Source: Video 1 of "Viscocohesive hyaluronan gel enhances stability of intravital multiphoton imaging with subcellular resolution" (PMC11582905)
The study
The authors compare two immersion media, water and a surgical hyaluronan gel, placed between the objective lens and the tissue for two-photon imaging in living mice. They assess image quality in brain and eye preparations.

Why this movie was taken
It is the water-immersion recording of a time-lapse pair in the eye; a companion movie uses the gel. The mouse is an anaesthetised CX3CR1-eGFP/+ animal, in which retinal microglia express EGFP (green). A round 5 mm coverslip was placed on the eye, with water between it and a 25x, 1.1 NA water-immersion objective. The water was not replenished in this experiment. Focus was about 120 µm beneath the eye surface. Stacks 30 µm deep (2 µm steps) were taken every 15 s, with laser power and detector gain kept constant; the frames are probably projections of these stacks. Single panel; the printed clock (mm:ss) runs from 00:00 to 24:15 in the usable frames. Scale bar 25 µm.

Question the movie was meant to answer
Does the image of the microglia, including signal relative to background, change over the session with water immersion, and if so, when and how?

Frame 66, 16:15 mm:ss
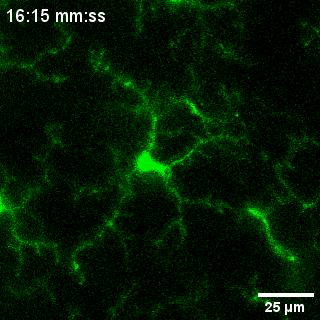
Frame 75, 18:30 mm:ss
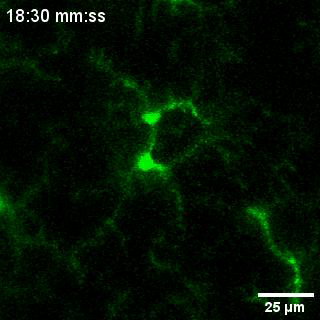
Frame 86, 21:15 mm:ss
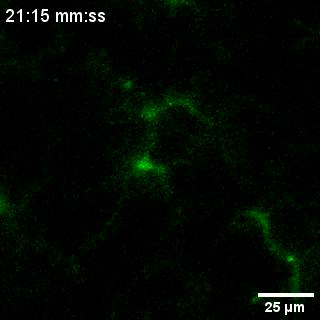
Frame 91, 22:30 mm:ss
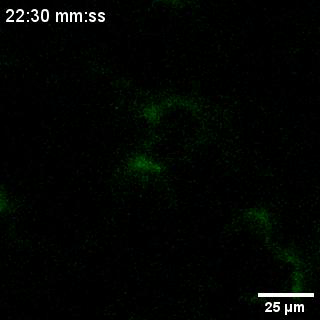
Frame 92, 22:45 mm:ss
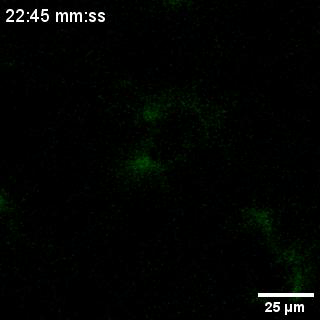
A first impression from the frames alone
A second microglial body and its branch may lie under or over the central cell, at another depth. Seen: a compact body about 6–8 µm across shows at 13:30–14:00, is very bright at 18:30, and is present again as a dimmer swelling from 20:45 to about 23:30, always at the same place. The arched branch joins it each time it shows. The right-hand segment gains a continuation of about 20 µm at 18:30 that stays visible late. A diffuse glow at the bend of the upper process in early frames fits an object just outside the imaged depth. Notes: at 19:00 the body, arched branch and right-hand segment were displaced together while the central soma hardly moved. Established: retinal microglia occupy several layers. Inference: these parts form a second, deeper or shallower set of cells, and part of what looks like the central cell's arbor belongs to a neighbour. A soma of 6–8 µm would be small, so a process bend or a vessel-associated macrophage is also possible.

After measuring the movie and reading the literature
Hidden microglial body at another retinal depth
What looks like part of one retinal microglial cell in this flattened movie is probably a neighbouring cell at a different depth, exposed when the eye or the focus shifted for about half a minute.

Retinal microglia occupy stacked layers, and a flattened stack can merge cells of different layers into one apparent arbor. The first reader suspected this on the central cell's upper process. The decisive tests, unprojected planes and a nuclear label, cannot be run here; what follows is one body in one field.

A compact body about 7 µm across, 21 µm from the central soma, brightens at 13:30-14:00 and is strongest at 18:30-19:00. At 18:45 and 19:00 the central soma blurs and loses more than half its brightness while the body stays sharp; at 19:15 the soma is back. Arrival of a cell would not do this; a change in sampled depth would. This exchange happened once. Of three episodes in which body, arch and right-hand continuation brightened together, two showed a sharp body and only one lost the soma.

At 19:00, 7 of 36 matched tiles jump 8-9 µm in one direction, 17 stay within 4 px, and none jumps in five control pairs. The body, proximal arch, lower continuation and one lower process jump; the left soma, central blur and upper right segment do not. Planes are scanned at different moments, so a partial jump reports plane membership (inference). The right segment did not move as a whole, as first claimed: its shift is graded from 0 to about 15 px, as is the arch, so processes probably slope through depth. That speaks against two clean layers.

Before the event, arch and continuation already fluctuate together (r=0.81; 0.73 without the 13:15-14:30 episode) and the body with them, without a link to the central upper process (0.04). But the body is not anticorrelated with the central arbor. Near 21 min, body, proximal arch and continuation keep 0.76-1.11 of earlier brightness and most of the central and left arbor 0.15-0.38, though the distal arch and upper right segment keep only about 0.4. Focal shift may add to fluid loss; its share is untested.

The body is probably a soma: compact, display-saturating, with a tapering branch. A branch point on the central cell's ascending process remains possible, although that process dims with the soma while the body brightens. The sign of depth is unknown.

The gel movie shows one comparable blob, but most neighbours there hardly changed.

The source paper does not report this in text, Fig. 2 or supplement. Layered, overlapping CX3CR1-GFP microglia are already published (PMC11002095). This is a new example, useful as a caution for tracing arbors in projections.

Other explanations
1. Branch point or swelling of the central cell's own process climbing through depth, 0.2. For: process and body join in projection; graded shifts show that processes here do span depth. Against: body and upper process uncorrelated (r=0.04); in frame 76 the process keeps 0.42 while the body reaches 2.1x. Not excluded.
2. Perivascular or border-associated macrophage, 0.1, a sub-case of a separate cell. The stretched right segment could fit; no vessel dye, so untested.
3. Real arrival of a cell or GFP rise, <0.02. Against: reversible within 15-30 s, together with soma defocus.
4. Projection, splice or compression creating a false body, <0.02. Against: same body and partners in 2 sharp episodes plus the late frames. The sudden visibility and jump ARE motion/projection effects on a real structure.
5. Saturation making a process look like a body, 0.03. Against: only 1-3 near-saturated pixels in frames 55-56 with FWHM still 7-8 µm.

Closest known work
Nearest: PMC11002095 (opened). CX3CR1-GFP microglia in GCL, IPL and OPL; GCL-to-IPL distance about 11 µm; long IPL processes make GCL and IPL cells hard to separate. Same: overlapping layers, same reporter. Differs: layers resolved from z-stacks and sections, not a focus excursion in a projected live time-lapse.
PMC12541322 (opened): transpupillary two-photon imaging of retinal microglia, three layers described, fixed imaging depths. No projection mix-up in the passages read.
PMC8608893 (opened): retinal microglia spacing, mean nearest neighbour 30-32 µm, minimum about 10 µm; so 21 µm does not by itself prove another layer.
PMC3543396 (abstract only): filtering of movement artefacts in two-photon intravital imaging.
Left as new: only this example, and reading depth membership from a partial jump in a flattened movie.

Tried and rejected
- Whole right segment as part of the displaced set: rejected, upper end moved 1 px; arch vs upper right segment r=-0.04 and body vs it 0.11.
- Two discrete sets: not shown, graded shifts.
- Small frame-wise shifts, frames 1-74: weak (arch-continuation 0.34/0.42, arch-soma -0.24/-0.09), not relied on.
- Upper-tip shift: (12,20) was a mismatch; restricted search r=0.61 at (1,0); not used. Tiles higher on that process moved 3-6 px.
- Gel-movie components mostly lateral edge shifts, no layer separation. Gel soma ROIs in a check were misplaced, replaced in a check.
- Early glow as proof: too weak.
- Deeper vs shallower from the fade: water loss and focus shift are confounded.

